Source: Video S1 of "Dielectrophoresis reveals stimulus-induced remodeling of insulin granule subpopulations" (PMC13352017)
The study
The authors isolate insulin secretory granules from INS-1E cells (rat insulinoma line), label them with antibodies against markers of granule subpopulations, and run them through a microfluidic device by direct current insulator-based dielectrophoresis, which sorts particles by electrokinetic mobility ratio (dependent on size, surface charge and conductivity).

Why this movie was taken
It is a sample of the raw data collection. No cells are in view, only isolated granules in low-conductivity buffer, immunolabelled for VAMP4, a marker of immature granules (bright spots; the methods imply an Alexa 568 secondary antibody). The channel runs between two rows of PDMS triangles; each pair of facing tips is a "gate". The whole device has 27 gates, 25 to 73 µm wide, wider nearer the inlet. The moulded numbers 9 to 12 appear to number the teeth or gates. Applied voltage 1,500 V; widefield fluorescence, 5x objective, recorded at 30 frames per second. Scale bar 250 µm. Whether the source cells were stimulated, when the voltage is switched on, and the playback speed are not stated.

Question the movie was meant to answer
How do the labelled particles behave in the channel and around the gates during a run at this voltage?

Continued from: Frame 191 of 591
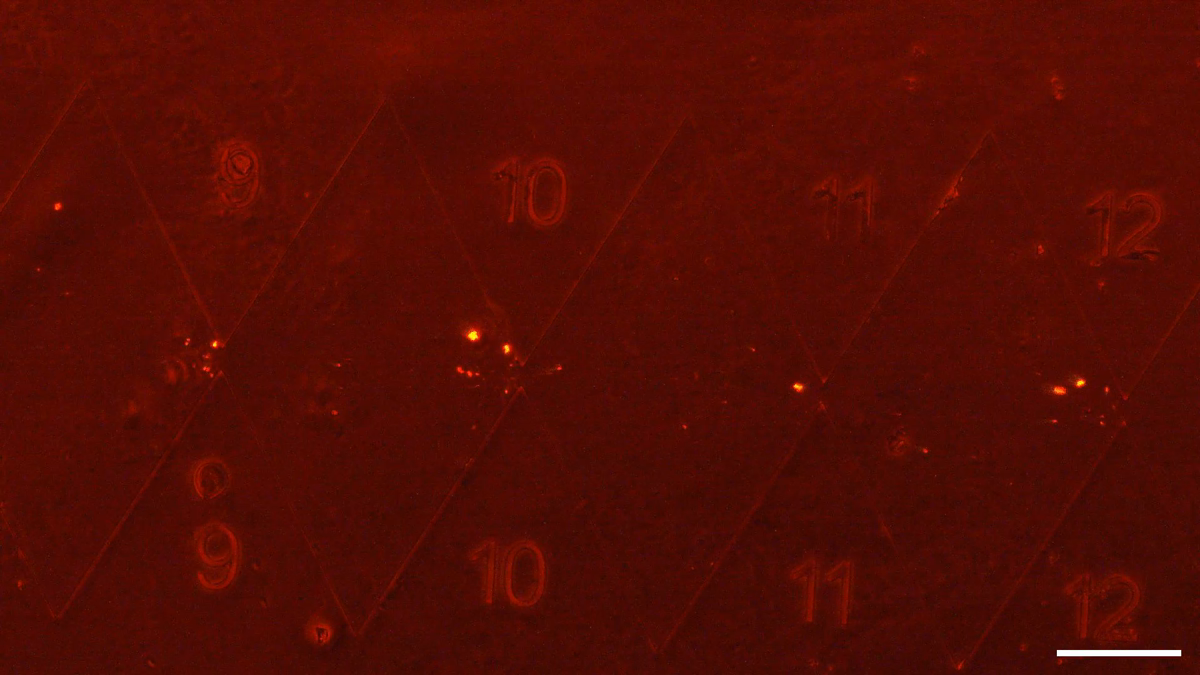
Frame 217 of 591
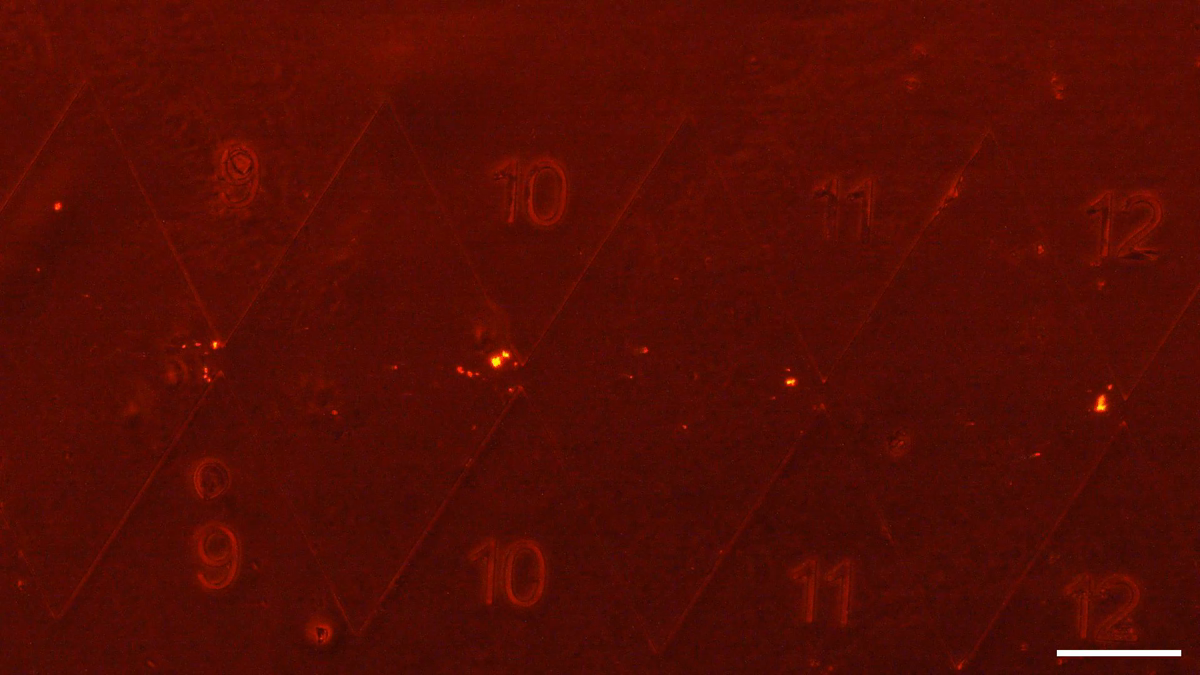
The gates now hold the largest VAMP4-labelled aggregates. The brightest one slows from about 5 to 3 µm per frame on its way into gate 10, halts around frame 208 roughly 55 µm short of the tips, then slides toward the midline beside the spot already held. At gate 12 a leading aggregate runs in to about 28 µm from the tips by frame 200, then moves back about 17 µm upstream and meets its follower at about frames 204-206. This repeats the reversal seen at gate 11 and again excludes adhesion to the wall. The two then lie across the channel, suggesting a shared balance line; mutual attraction or contact may add to this.

The spot at gate 11 eases about 16 µm back upstream and settles. Its recent joining may be the cause: dielectrophoretic force grows roughly with particle volume but drag with radius, so a larger unit should balance farther upstream. The new unit at gate 12 also edges several µm upstream, so a slight weakening of forward drift is an alternative, although the spots at gates 9 and 10 scarcely shift.

Smaller particles still travel. Two that leaked through gate 10 slow as the pocket widens, and the slightly brighter one leads, so brightness is an imperfect guide to mobility.

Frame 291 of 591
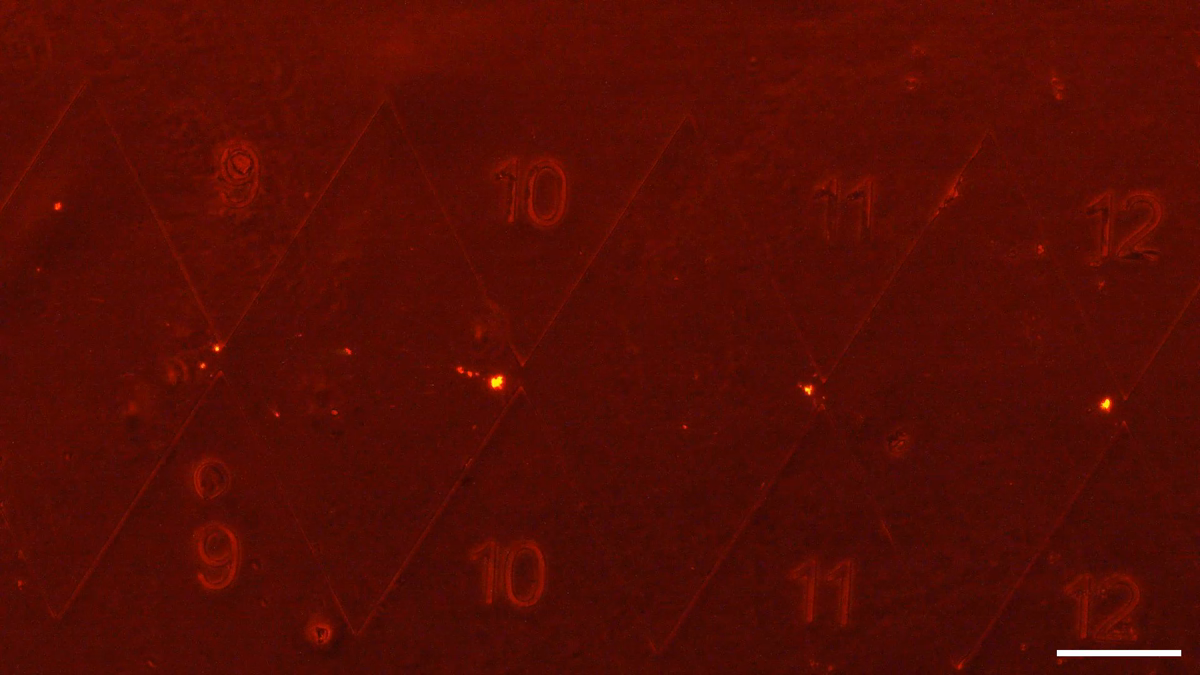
All the gates respond together here: around frames 228-229 the held VAMP4-labelled aggregates at gates 10, 11 and 12 begin moving downstream at once, by about 10, 15 and 12 µm within 8 frames, and dim particles held at gate 9 advance too. Mobile particles between gates 10 and 11 speed up by about a sixth at the same moment. A shared rise in forward drift, probably a small flow disturbance, fits better than a change in any one cluster; a higher voltage should instead have pushed held particles upstream. Gate 11's aggregate ends about 35 µm nearer the tips by frame 254 and stays there, while the other two partly return.

Consolidation continues. At gate 10 the bright spot slides about 40 µm across the channel, to just beyond the midline, and its smaller companion closes in until the two are indistinguishable by about frame 279. The pair at gate 12 swings about 25 µm across and back while compacting. Attraction between field-polarised particles probably draws them together, though optical overlap cannot be excluded.

Smaller particles that leaked through gate 10 reach gate 11, where at least one appears to join the cluster. Gate 9 loses several dim particles, so its retention remains weak.

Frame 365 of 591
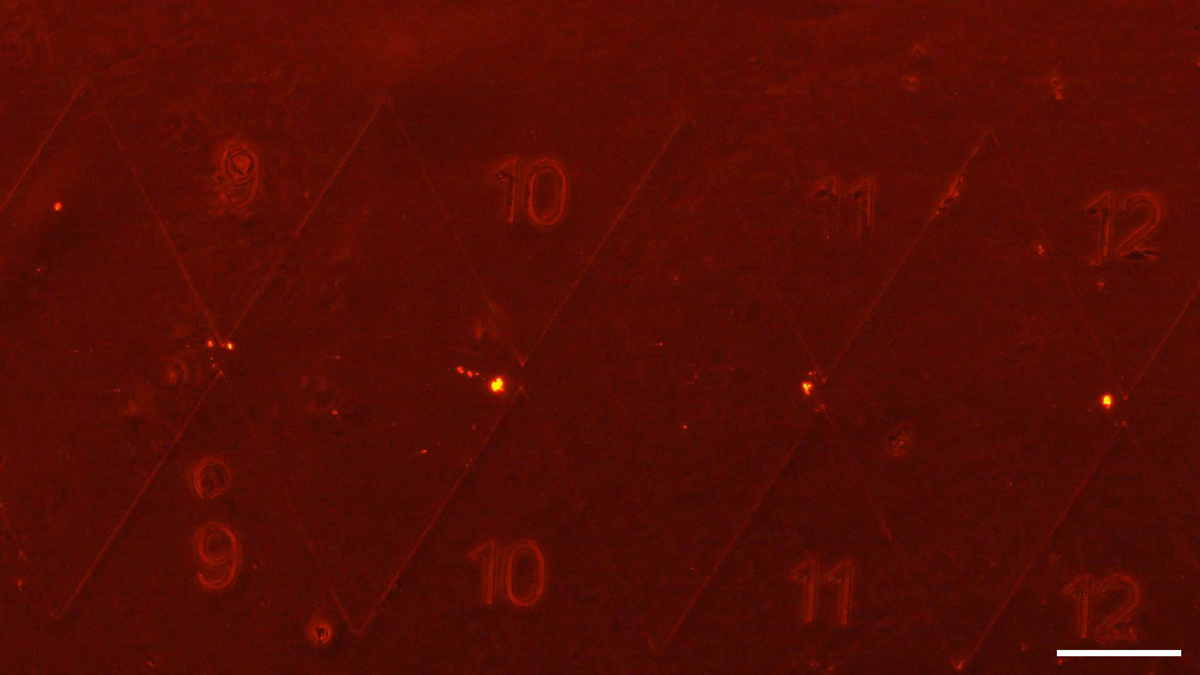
The held VAMP4-labelled aggregates at gates 10, 11 and 12 keep their distance from the tips to within about 5 µm and wander only about 15 µm across the channel, as expected if drift and dielectrophoresis remain balanced.

Gate 9 changes most. At frames 311-314 its brightest particle slips about 25 µm around the upper tip to the tooth's downstream face, then stays fixed. If dielectrophoresis repels particles from high field, it should push them onward beyond the tip, so adhesion to the tooth now looks more likely than a force balance there. A dimmer particle moves about 45 µm across the channel and settles just upstream.

Of two particles approaching gate 10, the fainter initially travels faster (about 90 versus 75 µm per 12 frames). The brighter arrives first, runs past the held cluster to the gate mouth by about frame 337, then creeps back upstream and joins the cluster by about frame 350. Another reversal like this fits suspension and capture, perhaps helped by attraction to the large cluster. A fainter particle slips through beside it and emerges beyond the tips by frame 343, so retention is still selective. Elsewhere one particle dips into the lower recess past gate 9, slows, then turns back toward the midline.

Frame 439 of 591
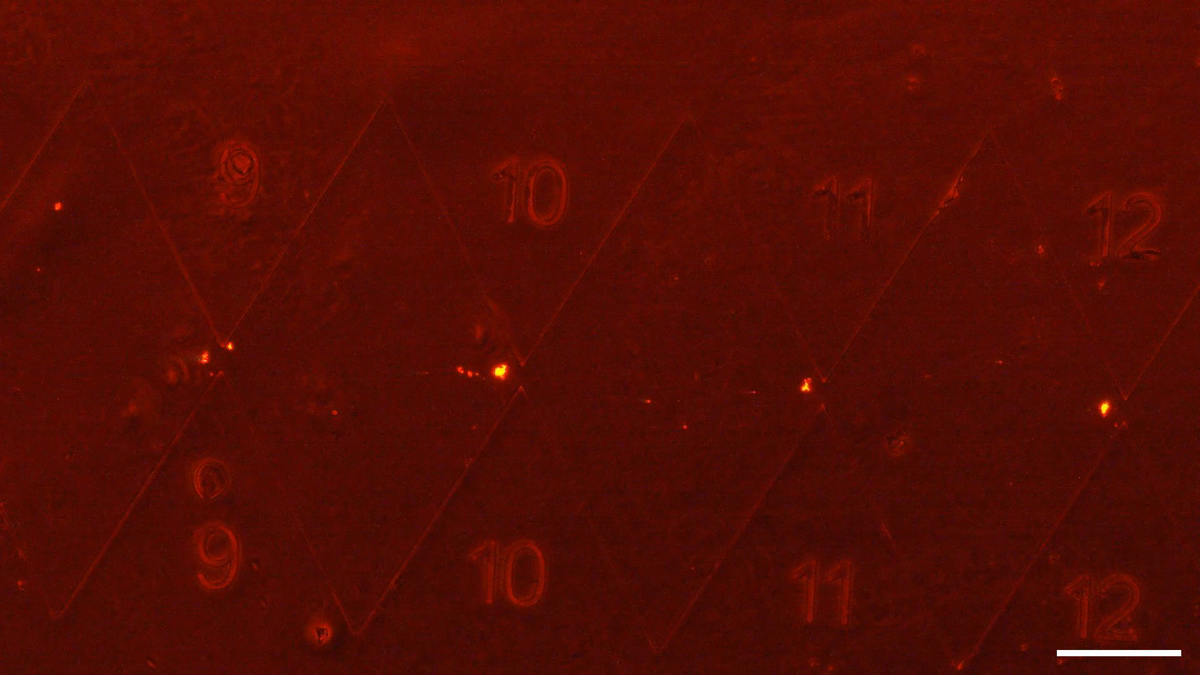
The held aggregates remain mobile across the channel while their distance from the tips hardly changes. At gate 10 the large VAMP4-labelled aggregate drifts steadily about 26 µm toward the upper tooth with almost no axial progress, which argues against its being stuck.

A new bright aggregate reaches gate 9. It speeds up from about 80 to 130 µm per 12 frames as the channel narrows, and is last seen about 40 µm short of the tips, so braking is not yet resolved. The dimmer particle there leaves its place by the tooth and, as the newcomer arrives, merges with it or overlaps it. Attraction between field-polarised particles would explain this and implies the dim one was still suspended. Its bright neighbour at the tip does not respond, further favouring adhesion for that one.

Leakage continues: a dim particle that has come round through the lower recess reaches the edge of gate 10's cluster near frame 390, and probably the same one emerges beyond the tips and slows as the pocket widens.

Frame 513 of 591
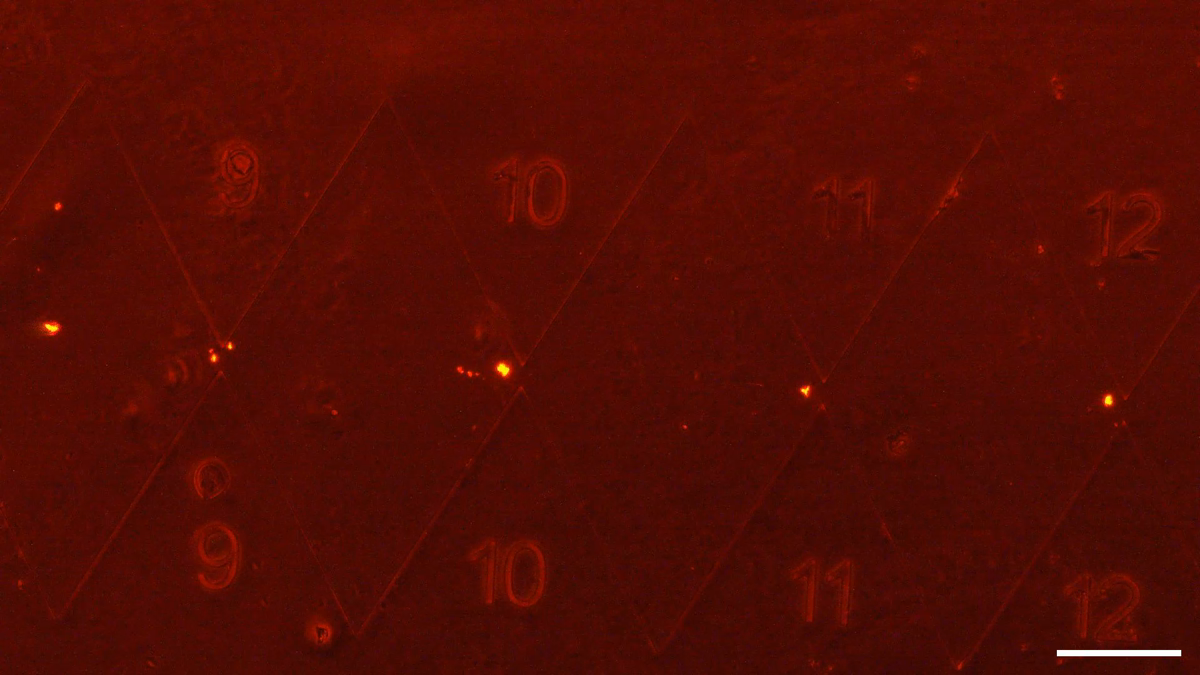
Gate 9 now captures the newcomer: its VAMP4-labelled aggregate, probably combined with the dim particle, advances only about 18 µm by frame 451. It then stays about 20 µm short of the tips, near where the first aggregate stopped, and slides roughly 10 µm across the channel toward the lower tooth, with a small dim companion hovering beside it. This resolves the braking left open before and fits a recurring force balance. Its fixed neighbour still does not respond.

At gate 10 the large aggregate shifts about 20 µm toward the tips by frame 464. At about frame 471 the aggregates at gates 10, 11 and 12 all start moving within the same few frames: gate 10's turns back upstream, gate 12's slides about 25 µm across the channel, and gate 11's shifts about 15 µm. A disturbance of the shared field or flow is the likeliest trigger, and the return at gate 10 implies a restoring balance, not adhesion.

Leaked particles leave the pocket before gate 11; one reaches that cluster around frames 476-488, where it may join or slip past. A very bright aggregate enters upstream of gate 9, covering about 90 µm in 12 frames. It is faster than the earlier brightest one, so brightness predicts mobility poorly.

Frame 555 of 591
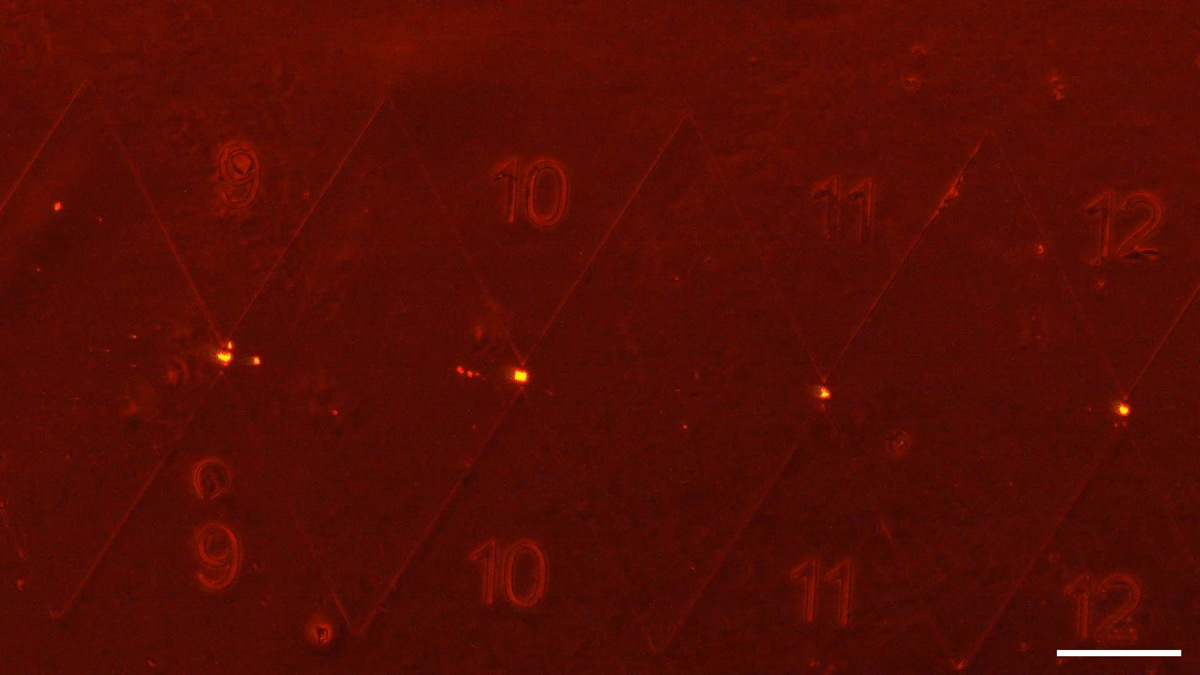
Holding now fails at all the gates together, probably because the voltage has been lowered or switched off. From frame 549 the VAMP4-labelled aggregates at gates 10, 11 and 12, until then steady, start downstream within a frame of each other and cover about 30-40 µm to the tips by frame 555. At gate 9 the held particle shoots about 85 µm to beyond the tips, leaving behind a dim companion that had separated from it around frames 546-548. That companion is overtaken by the very bright newcomer, so close association at a gate need not mean adhesion. A small pocket particle upstream of gate 9 slows from about 50 to 38 µm per 7 frames. A pressure surge would speed it up, whereas dielectrophoresis falls roughly with the square of the field, so residual flow could carry held particles forward.

The newcomer speeds up from about 50 to 75 µm per 7 frames and reaches gate 9's tips without braking. Its arrival could also have dislodged the particle there, but cannot explain release at three other gates. The fixed spots at gate 9's tip and upstream of gate 10 do not move, strengthening adhesion for both.

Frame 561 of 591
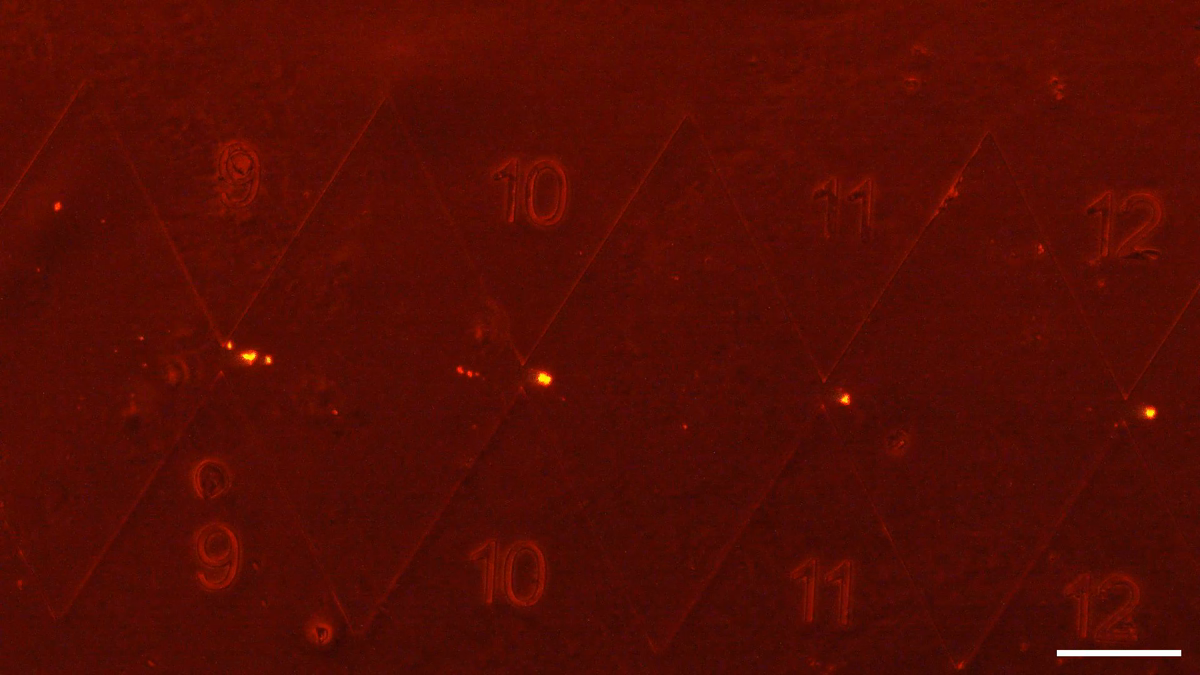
The release is complete: the VAMP4-labelled aggregates at gates 10, 11 and 12 all slip through and emerge about 42-52 µm farther downstream. They move at similar pace despite different brightness, and the one at gate 10 slows from about 10 to 5 µm per frame as the channel widens. That resembles passage at gate 11 before the step, as expected if dielectrophoresis has largely vanished and a weak background flow, probably residual pressure flow, now carries everything.

At gate 9 the very bright newcomer also passes, slowing from about 14 to 5 µm per frame and closing on the particle ahead, which is already in wider channel. Small particles upstream of gate 9 creep only about 7-17 µm, so a pressure surge remains unlikely.

The bright cores at gates 10 to 12 have not visibly broken up, although a dim particle has appeared at the edge of gate 11's aggregate, about 20 µm from its centre. If the field really is off, attraction between polarised particles should have ended, so the cores may be truly stuck together, though six frames are short for a test. The fixed spots at gates 9 and 10 stay behind, clearly adherent.

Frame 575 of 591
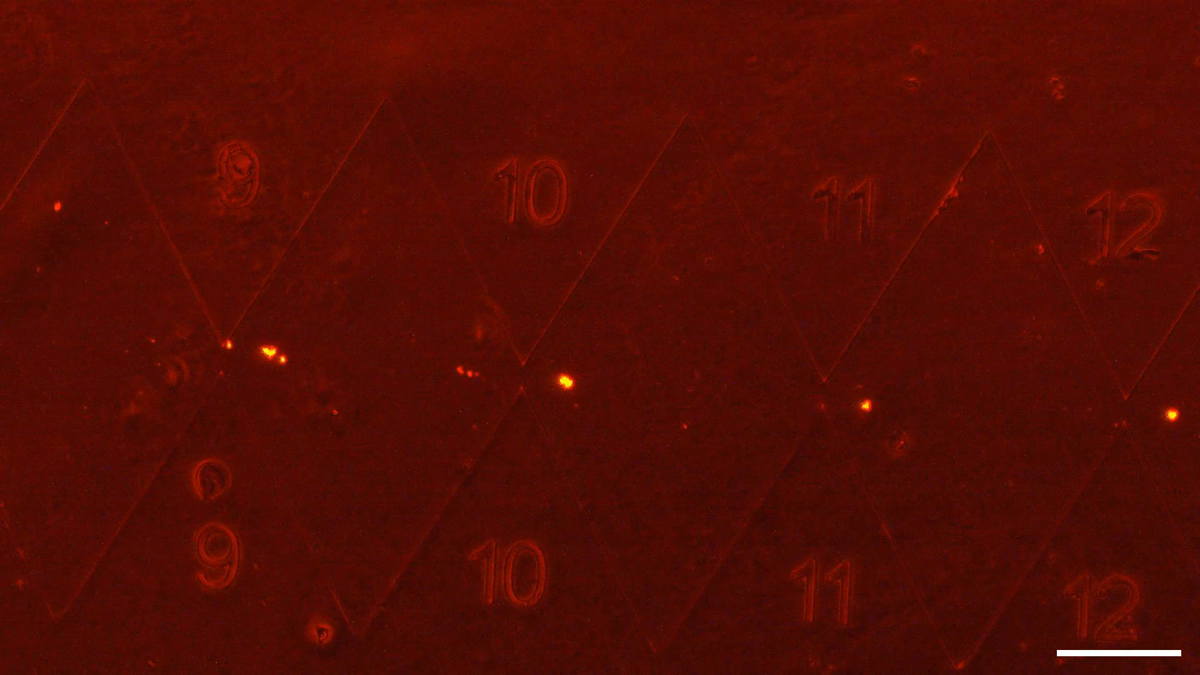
The VAMP4-labelled aggregates now coast passively after release, spreading into the pockets on what is probably residual pressure flow. In 14 frames those beyond gates 10, 11 and 12 each advance about 42-46 µm despite different brightness, slowing as the channel widens. Beyond gate 11 the speeds nearly repeat those measured at the same places before the step (about 3.2 versus 3.0 µm per frame, then 2.1 versus 1.8), as expected if the same weak flow drove both phases and the field was low or off in each. Beyond gate 9, the very bright aggregate covers about 41 µm and the particle ahead about 29 µm, so their gap closes from about 38 to 26 µm. Decelerating flow explains this without attraction.

Clusters now divide by behaviour. The dim particle at the edge of gate 11's aggregate moves away across the channel, from about 20 to about 41 µm, as spreading flow separates unattached neighbours. The gate 10 cluster instead keeps its outline where such flow should shorten and broaden a loose group, which fits adhesion within the bright core, though blur limits this. The adherent spots at gates 9 and 10 remain fixed.

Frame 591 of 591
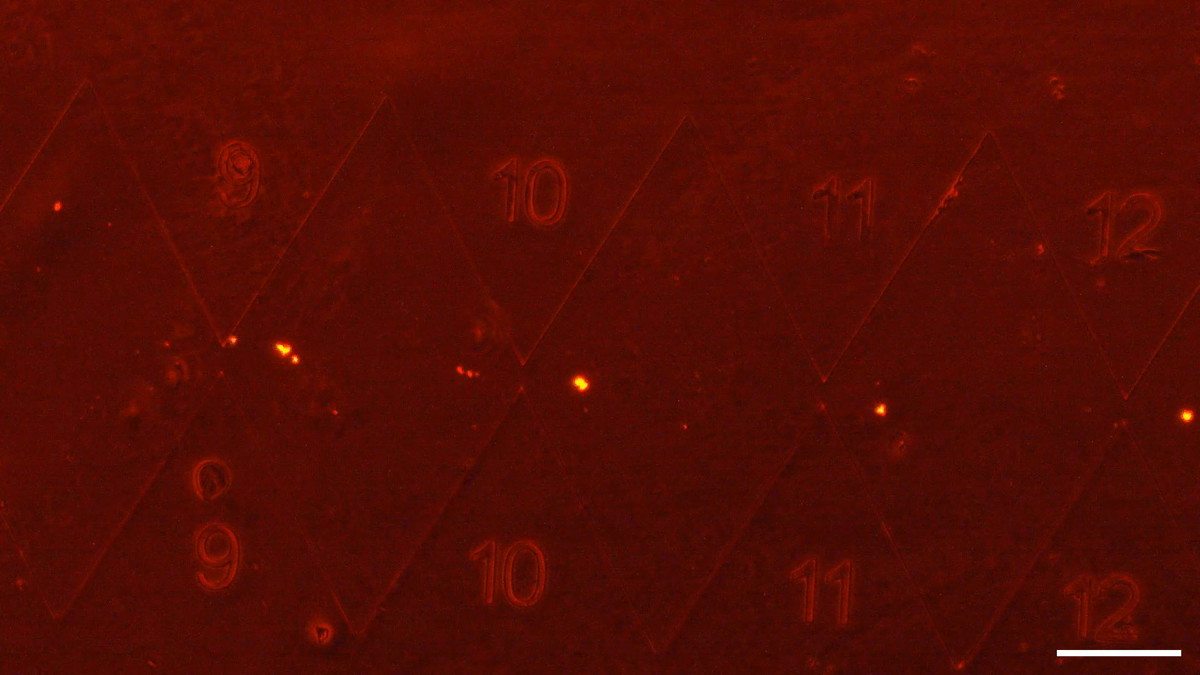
The released VAMP4-labelled aggregates keep coasting downstream and slowing. Those beyond gates 10, 11 and 12 each cover about 30-32 µm in 16 frames, at roughly 2 µm per frame, down from about 3. Their matching pace despite different brightness still points to a shared weak flow, probably residual pressure, with the field low or off. Beyond gate 9, the very bright aggregate and its neighbour now travel almost together at a nearly constant separation, as neighbours in slow flow would without attraction. The bright cores remain intact, consistent with adhesion between granules but not proof of it, whereas the dim particle that came away from gate 11's aggregate is now about 53 µm from it, so that association was only temporary.

The spot at gate 9's tip is not permanently fixed: after holding still, it shifts about 10 µm downstream along the tooth's face around frames 588-591. That suggests a weak attachment slipping, perhaps at one contact point. The group upstream of gate 10 remains adherent.

Overall, the movie shows reversible, selective holding, but with one label and unresolved aggregates it cannot link holding to granule maturity.

